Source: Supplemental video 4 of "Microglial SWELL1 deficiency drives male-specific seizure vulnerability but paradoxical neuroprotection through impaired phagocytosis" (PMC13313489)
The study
The authors delete SWELL1, the essential subunit of the volume-regulated anion channel, in mouse microglia using tamoxifen-inducible Cre, and test its role in seizures, neuronal loss and microglial behaviour.

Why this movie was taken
It is one of a pair (Videos 3 and 4) from an in vitro bead phagocytosis assay comparing SWELL1 knockout and control microglia. The file does not say which genotype this one shows; knockout is likely from the order, but unsure. Purified primary microglia express tdTomato (red). Latex beads (green) were coated with serum IgG, which engages Fcγ receptors, and added in serum-free medium. A faint blue signal is not explained. Single panel, widefield fluorescence, 20× objective. The printed clock runs from 0 to 120 min over 41 frames, about 3 min per frame if evenly spaced, although the methods state 5 min intervals. No scale bar.

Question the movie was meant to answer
Do these microglia take up the beads over two hours, and if so how many cells, how much and how fast?

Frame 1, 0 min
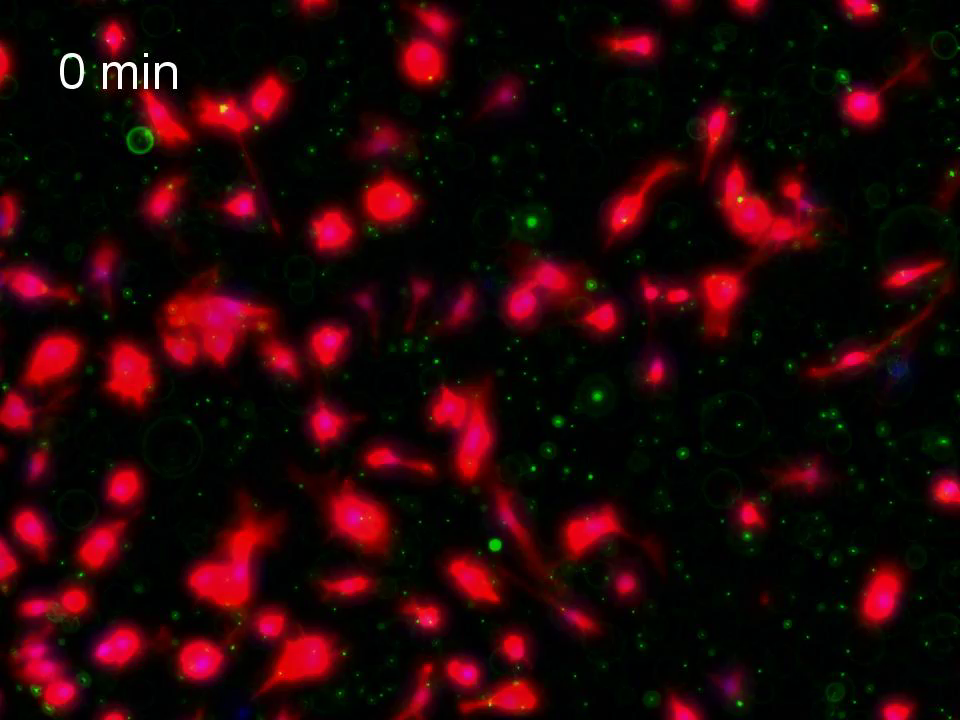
These are primary mouse microglia, the brain's resident phagocytes, carrying cytosolic tdTomato and meeting latex beads coated with serum IgG. In phagocytes generally, clustered IgG engages Fcγ receptors, and ITAM-Syk signalling drives actin to push a membrane cup around the particle. The cup seals into a phagosome, which then matures by fusing with lysosomes. Serum-free medium limits competition from soluble IgG. The experiment asks whether uptake depends on SWELL1, without which the volume-regulated anion channel cannot work. Loss of anion and water efflux might plausibly alter cell volume, protrusion or phagosome handling, but this single movie, of unstated genotype, cannot settle that.

At the start, the microglia are already mixed in shape: many are compact and amoeboid, others are bipolar with long processes, and one large, lumpy mass is probably several cells clumped together. Most beads still lie free between the cells, and the faint broad rings are probably beads above focus that have yet to settle. A few bead spots already overlap cell bodies, but widefield imaging cannot separate resting on top, receptor-bound and engulfed. These overlaps are therefore the baseline: uptake would appear as beads accumulating in and moving with cells while nearby free beads disappear.

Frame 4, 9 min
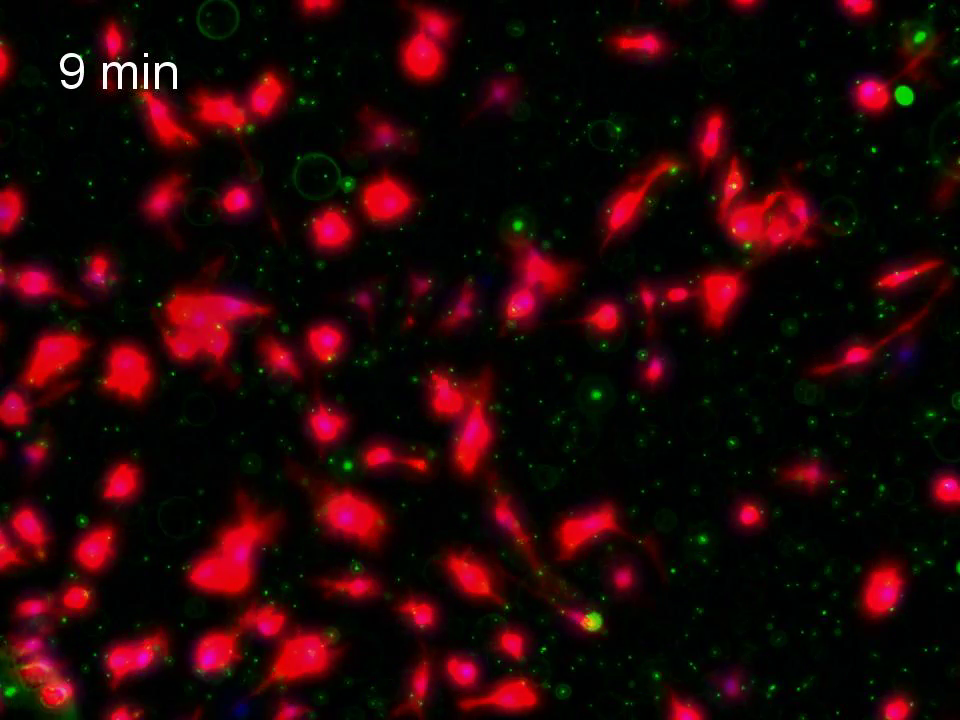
The microglia are remodelling their edges and meeting beads, but nine minutes gives no clear evidence of engulfment. Most small bead spots over cell bodies come and go between time points, as expected if beads drift past or touch briefly without being held by receptors.

The best candidate for lasting contact is a bright bead or clump beside the long process of a rounded cell near the top edge: it appears beyond the tip by 3 min, shifts most of a cell width toward the cell and lies at the process by 9 min. Drift, settling or receptor capture could each bring it there. Larger bead clumps newly lie beside that cell's body and at the tip of another elongated cell, and diffuse bead signal now surrounds a crowded group in the lower corner; settling could explain all three.

Cell bodies barely move, so beads are probably reaching the cells more than cells are chasing them. One chain of touching cells, separate from the large lumpy mass, changes strikingly: its biggest member sends out a tdTomato-filled arch that meets a neighbour and rings dark hollows. Actin-driven ruffling or a lamellipodium could do this, but no bead is clearly enclosed, so macropinocytosis or simple cell rearrangement fits too.

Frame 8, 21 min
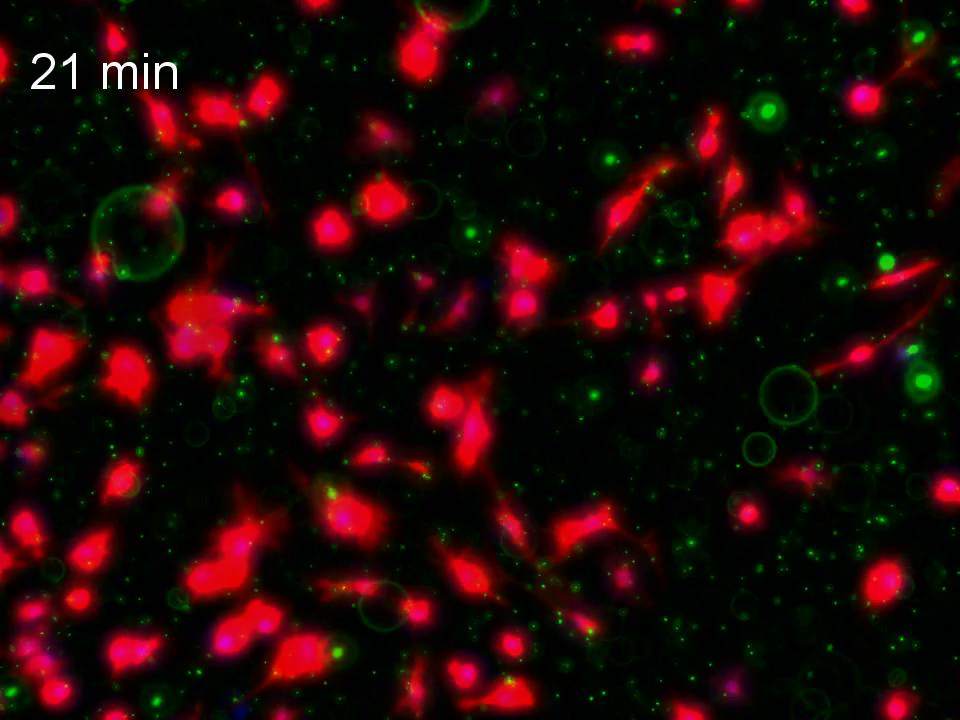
The microglia are still at the contact stage: beads reach them and a few stay, but most leave, and engulfment is not yet shown. The large bead bodies seen earlier beside the rounded cell and at the elongated cell's tip are both gone by 12 min, as is the diffuse signal over the corner group, so those were passing encounters.

Longer contacts persist at the rounded cell's process, where the bead has not moved since 9 min, and near the tip of another bipolar cell's process, where a small bead stays through 21 min. Clumps also reach the margins of two large amoeboid cells low in the field by 18 min and remain at 21 min. FcγR binding probably explains some of these, but large beads away from cells also barely move, so persistence alone does not prove capture.

The ring-forming chain of cells fills in its dark hollows, mostly by 15 min, and then compacts. This suggests folding ruffles or cell rearrangement; no bead is clearly sealed inside. Free beads are more numerous than at the start, so settling is outpacing any clearance.

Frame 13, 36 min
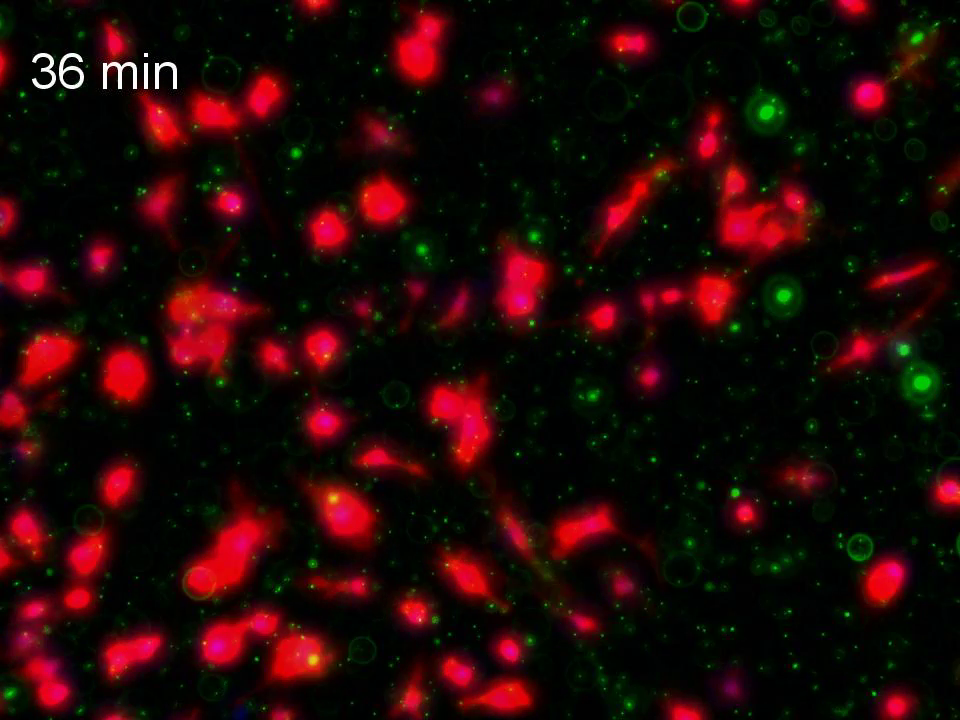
Two amoeboid microglia in the lower part of the field now give the first convincing signs of uptake. In the lower cell, a bead or clump beside the margin at 21 min overlaps the edge by about 27 min, lies within the tdTomato outline by 30 min and stays there through 36 min. The cell body hardly shifts, so the bead was drawn inward. In the upper cell, a bead at the base of a protrusion becomes surrounded by tdTomato as the cell draws in its edge and rounds up around it.

FcγR-driven actin cups probably pulled both in; in other phagocytes, dynein then carries phagosomes toward the nucleus. Retrograde surface flow could also drag a bound bead over the cell, and widefield cannot exclude that.

Uptake still looks rare and uneven. The rounded cell near the top edge keeps its bead out on the process, most cells show no lasting accumulation, and free beads remain abundant.

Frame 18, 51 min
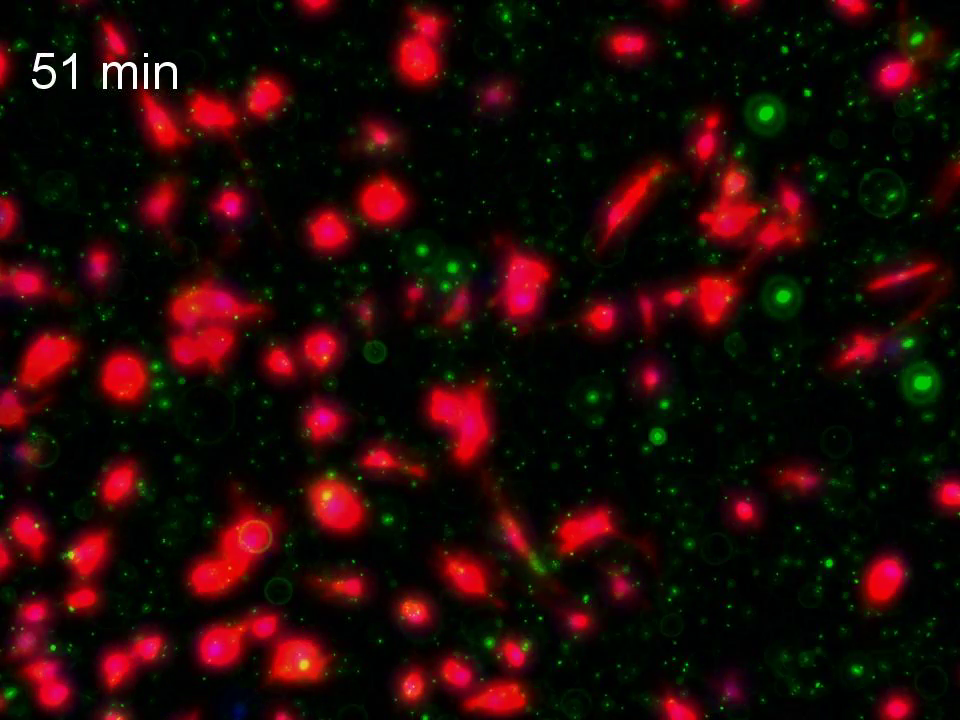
The two amoeboid microglia that drew beads inward are keeping them: through 51 min each bead stays inside its cell's tdTomato outline while the cell shifts and reshapes. In the lower cell the bead ends nearer the middle, and the upper cell rounds further around its own. Bead and cell staying together strengthens the case for sealed phagosomes, though firm binding on top of the cell still fits.

The rounded microglia near the top edge now moves toward the bead at its process. Its body starts forward at about 42 min and covers roughly half the distance by 48 min, while the bead barely moves. Actomyosin contraction probably pulls the body along an anchored process, but the bead is not engulfed. Bead signal also persists along another cell's long process, suggesting capture there.

Small beads are beginning to collect in other cells too. A few small microglia, two of them low in the field and one faintly labelled cell near the top, hold clusters of small spots through 42–51 min. About 9 of 56 cells that can be followed now carry bead signal clearly above their surroundings, roughly 16% against 5% of similar cell-free patches. Other contacts stay brief, including a bright bead on one cell at 42 min that is gone by 45. Free beads remain plentiful.

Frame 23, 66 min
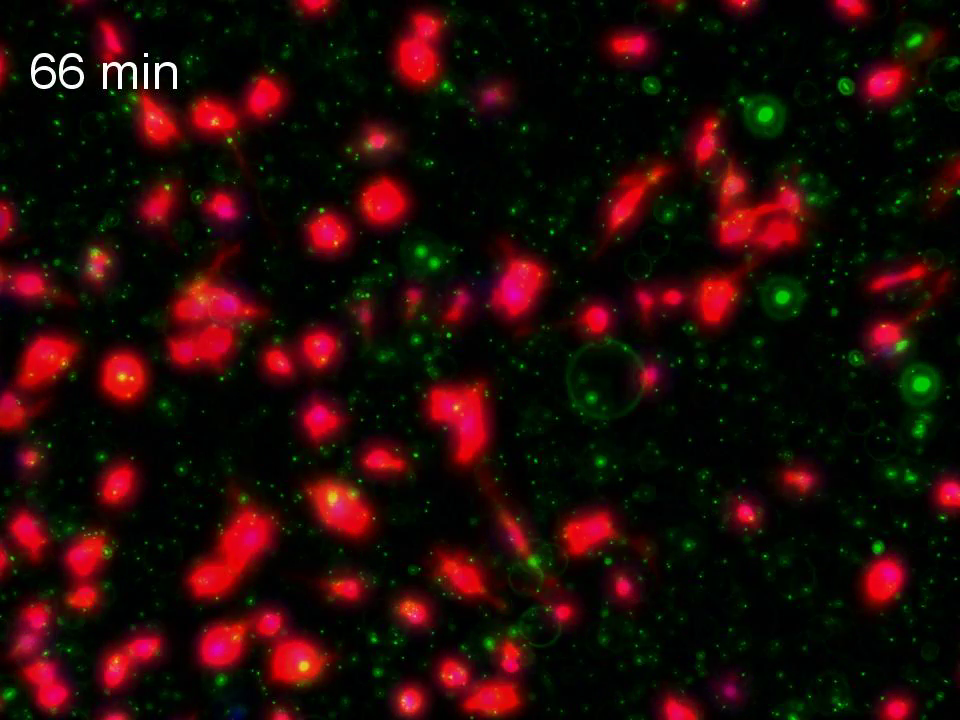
Uptake is spreading slowly through the population, and one cell gives a second clear inward movement of a bead. A round amoeboid cell on the left has beads beside it at 51 min; one lies just inside its margin at 57 min and near the cell centre by 63, about six minutes later, and it stays there at 66. FcγR capture followed by retrograde transport probably explains this, though no cup is visible and a bead dragged over the surface would look similar. The two earlier candidates still carry theirs. Several small cells keep gathering small spots, and about a quarter of the cells that can be followed now hold bead signal above their surroundings.

Toward the right edge, a spiky, elongated microglia draws in its trailing side, rounds up and shifts until it meets a nearly stationary bead clump by 63–66 min. Actomyosin contraction along an adhesion probably moves it; whether the bead guided it is unknown. The clump lies beside a faint body that has the unexplained signal but little tdTomato, perhaps a dead cell or debris. The rounded cell near the top edge, by contrast, gives back almost half of its advance, so that was not steady progress toward engulfment.

The ring-forming chain again arches its margins around a dark gap, with no large bead clearly inside. Free beads remain abundant.

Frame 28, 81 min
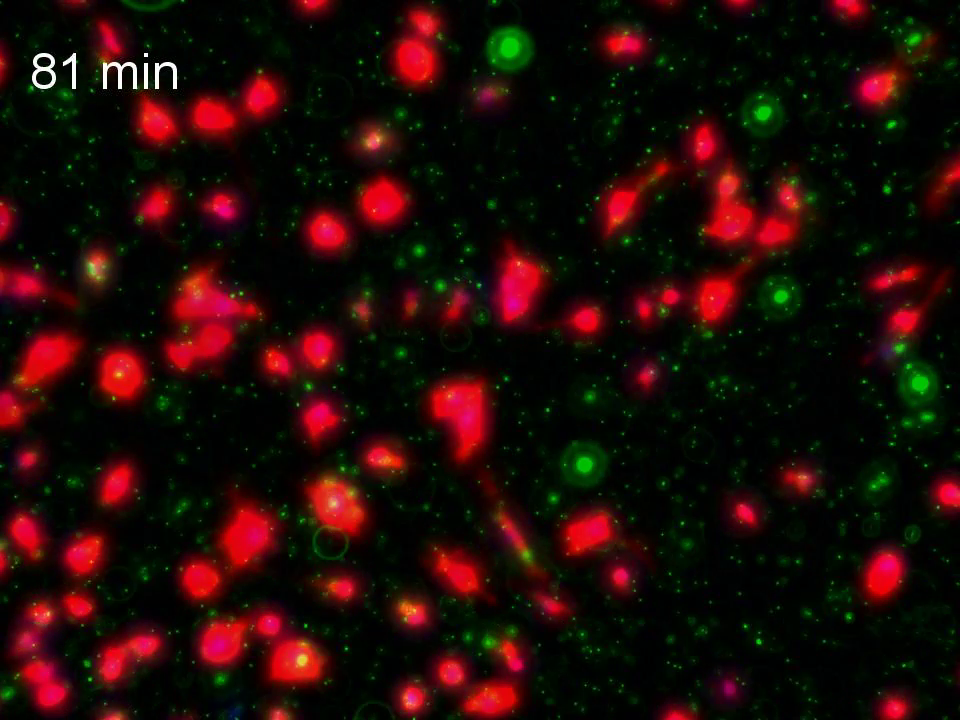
The microglia keep their beads and go on adding more, mostly in a minority of cells. The upper of the two low amoeboid cells gains new spots around its first bead from about 72 min, so it is probably feeding repeatedly; the lower one still carries its bead, now retained for over 45 min. The left-hand cell's bead stays at its centre. Small, dim cells near the left edge and near the top gain markedly stronger bead signal, much of it within their outlines. Uptake would explain this, but sticking to unhealthy cells would look similar. The rounded cell near the top edge now shows bead signal on the side facing its process.

The microglia that reached a bead clump toward the right edge shifts away from about 75 min, leaving the clump behind. Contact for some ten minutes therefore did not lead to engulfment.

The ring-forming chain loses its arch and parts into two bodies by 81 min, and a joined pair in the lower left also separates, probably through actomyosin-driven retraction and weakened contacts. Large beads still arrive and settle, so free-bead numbers alone cannot measure uptake.

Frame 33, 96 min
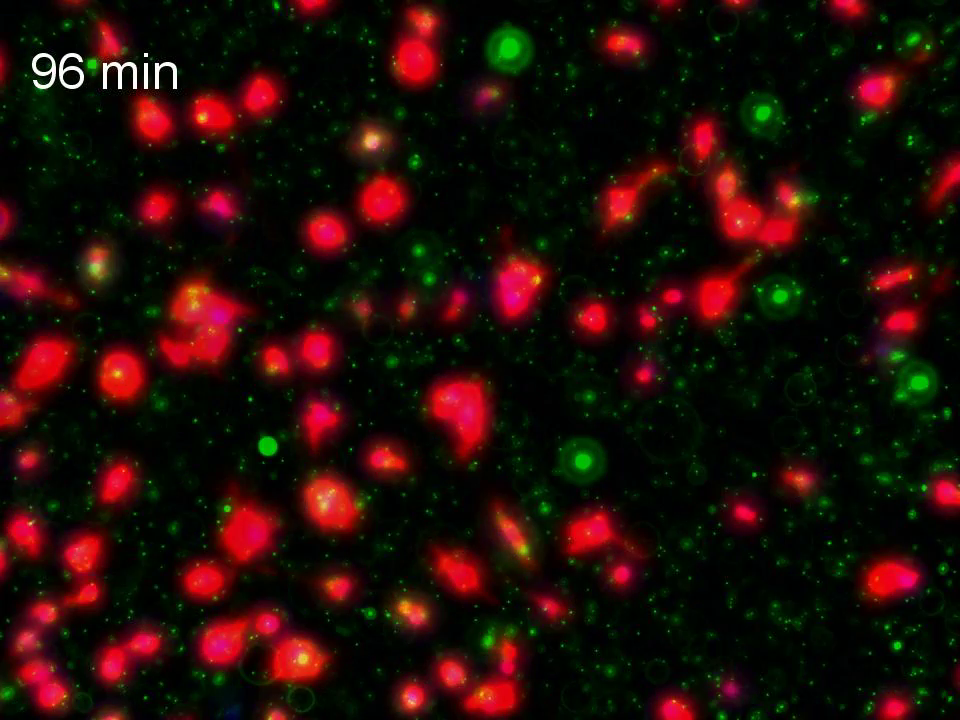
The microglia are now loading beads visibly faster than before, though unevenly. About 21 of 56 cells that can be followed hold bead signal above their surroundings, and the two low amoeboid candidates and the left-hand cell all retain theirs, the first two for more than an hour. The upper amoeboid cell shows several spots within its tdTomato outline, as expected if one cell feeds repeatedly.

The sharpest new gain is in the upper lobe of the large lumpy group, where scattered spots merge into a dense patch from about 90 min while the touching lower lobe stays almost bare. Neighbours meeting the same beads therefore differ, perhaps in FcγR level or activation state, which nothing here reports. The dim cells near the left edge and near the top also brighten further.

A long, thin microglia below the centre shortens and thickens, most clearly from about 90 min, with bead signal kept along it. Actomyosin retraction with beads bound or internalised would explain this. The spiky cell toward the right edge also loses its long process and compacts, without enclosing the nearby beads. The two parted bodies of the ring-forming chain touch again by 93–96 min.

Free beads keep increasing, so clearance is still not measurable.

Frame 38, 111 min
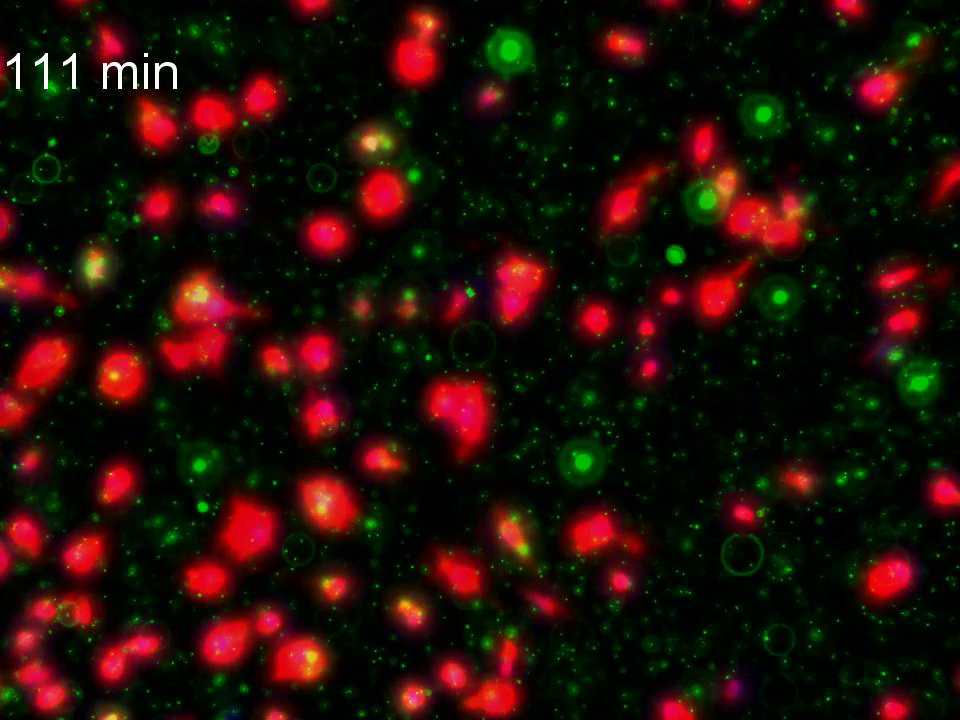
Bead loading continues, and the strongest increases are in cells that already hold beads. In the upper lobe of the lumpy group, the patch brightens between 96 and 108 min into one compact, intense mass beside the nucleus-like region, while the lower lobe stays nearly empty. Merging of phagosomes near the cell centre would give this shape, although a clump growing on top of the cell could too. The dim cells near the left edge and near the top likewise brighten. Both low amoeboid candidates and the left-hand cell still carry beads at 111 min.

The short cell below centre, whose process shortened earlier, now has its brightest bead signal at its lower end, consistent with cargo moving within or over it.

In the upper-right chain, two microglia press together by about 102 min and remain joined through 111, probably through changing actomyosin tension and adhesion. A large bead settles against a neighbouring small cell by 108 min and stays, but that cell, which already carries its own small-bead signal, neither moves nor wraps it. Size may matter: small beads are accumulating while the large ones stay outside.

The lumpy group's two lobes begin to draw apart. About four in ten cells now show bead signal above their surroundings, and free beads keep arriving.

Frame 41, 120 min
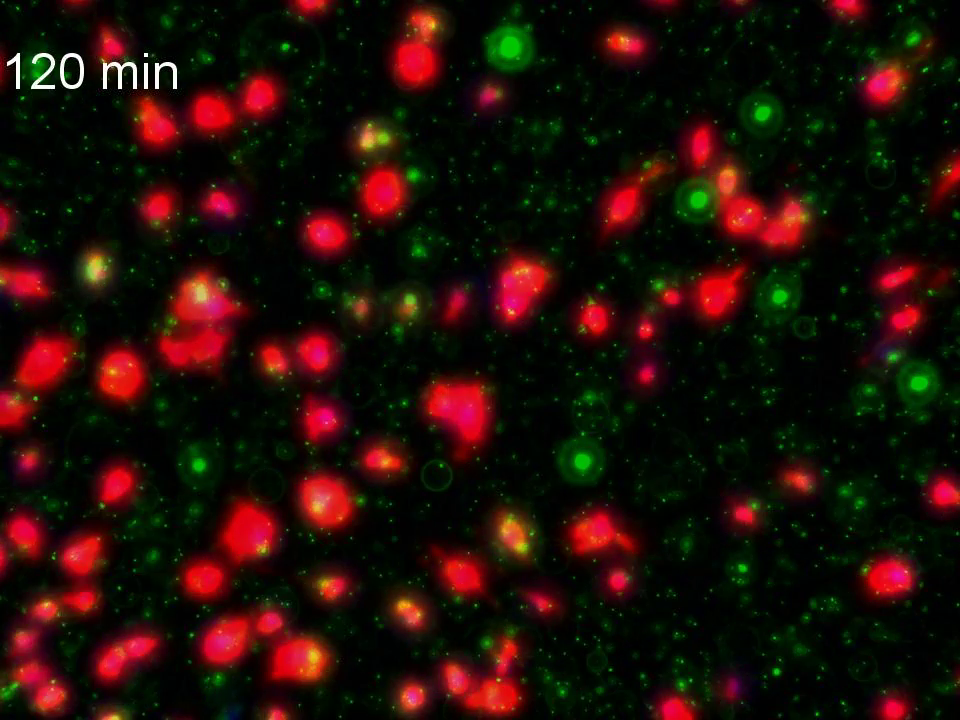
The microglia end the two hours with far more bead signal than they began with, unevenly shared. Both low amoeboid candidates and the left-hand round cell keep theirs inside their tdTomato outlines to 120 min, favouring stable phagosomes over chance overlap, though tight surface binding remains possible. The heaviest loads lie in a few cells: the upper lobe of the lumpy group, dim cells near the left edge and near the top, and the short cell below the centre, which rounds up further with its beads aboard, probably as actomyosin draws in the last of its process.

A large angular cell gains a small bead cluster at its edge only at 120 min, too late to tell capture from passing contact. In the upper-right chain, the large bead still lies outside its neighbour, so that contact did not become engulfment, and the two pressed bodies partly separate. The lumpy group's lobes are also apart from 114 min.

Overall, about 24 of 56 cells that can be followed end with lasting bead signal above their surroundings, against about 7% of cell-free patches, and roughly three-quarters of the gain comes after the first hour. The clearest entries took about six to ten minutes from margin to cell interior. Free beads have increased almost threefold, and any role of SWELL1 needs the matched movie.

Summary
Microglia bind IgG-coated beads through Fcγ receptors; in phagocytes generally, receptor clustering drives actin cups that seal into phagosomes. At 0 min these cells were a mix of amoeboid and process-bearing forms, with beads no denser over cells than between them, and contacts up to 21 min were mostly brief. Two amoeboid cells low in the field gave the first convincing captures: in the lower, a bead at the margin at 21 min lay inside the tdTomato outline by 30 min and stayed to 120; the upper moved over its bead by about 36 min and later added more. In a round cell on the left, a bead went from margin to centre between 57 and 63 min. Small cells gathered beads from about 42–51 min, and loading then became widespread but uneven, heaviest in a few dim cells, one lobe of a multicellular group and a cell that withdrew its process. Many cells rounded up, probably through actomyosin contraction, and multicellular contacts opened and closed. Free beads rose almost threefold as they settled.

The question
The movie answers this partly. Yes, many of these microglia probably take up beads. Of 56 cells followed throughout, those with lasting bead signal above their surroundings rose from about 1 at 21 min to 9 at 51, 15 at 66, 21 at 96 and 24 at the end (43%), against about 5–7% of cell-free patches in the later frames. Most hold a few spots; a few hold dense masses. The clearest entries took six to ten minutes from margin to interior, and about three-quarters of the population's gain came after the first hour. Widefield images cannot separate engulfed from surface-bound beads, so these numbers are upper limits on engulfment, and settling hides clearance.

In the paired Video 3, 47 of 54 cells reached the same level, with roughly twice the mean bead signal per cell area, although free beads increased far less there. The supplement's legend says uptake is reduced in Swell1 knockout microglia, so the weaker uptake here fits this being the knockout. One field each, with more cell area in Video 3, cannot prove that. Another LRRC8A-knockout study found normal microglial phagocytosis of several targets (PMC9304177), so the effect may depend on assay or cell state.

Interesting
1. Many microglia withdraw processes and round up between 0 and 120 min, including cells without obvious beads, and cells in Video 3 round up too. The cause is therefore probably not specific to one genotype: FcγR activation, serum withdrawal or phototoxicity could do it. I am confident of the rounding, not its cause. Bead-free and uncoated-bead controls, with cell-volume measurements and myosin inhibition, would help.

2. Late bead signal tends to be stronger over dim tdTomato cells (96 and 120 min), and the bead channel alone shows it, so bright tdTomato is not simply hiding beads elsewhere. Neighbours also differ: in the multicellular group the upper lobe fills while the touching lower lobe stays nearly bare. Dying cells may bind beads passively, or these cells may be more phagocytic. I am moderately sure of the pattern; the correlation is weak. A viability dye, FcγR staining and cytochalasin D would distinguish these.

3. Contact and engulfment seem uncoupled: a cell near the right edge met a bead clump at about 66 min, stayed for some ten minutes, then moved away. The clump may be too large, weakly opsonised, or stuck to the faint, nearly tdTomato-free body beside it. Confidence is low, from one cell. Varying bead size and IgG density, with confocal actin imaging and quenching of outside beads, would test this.

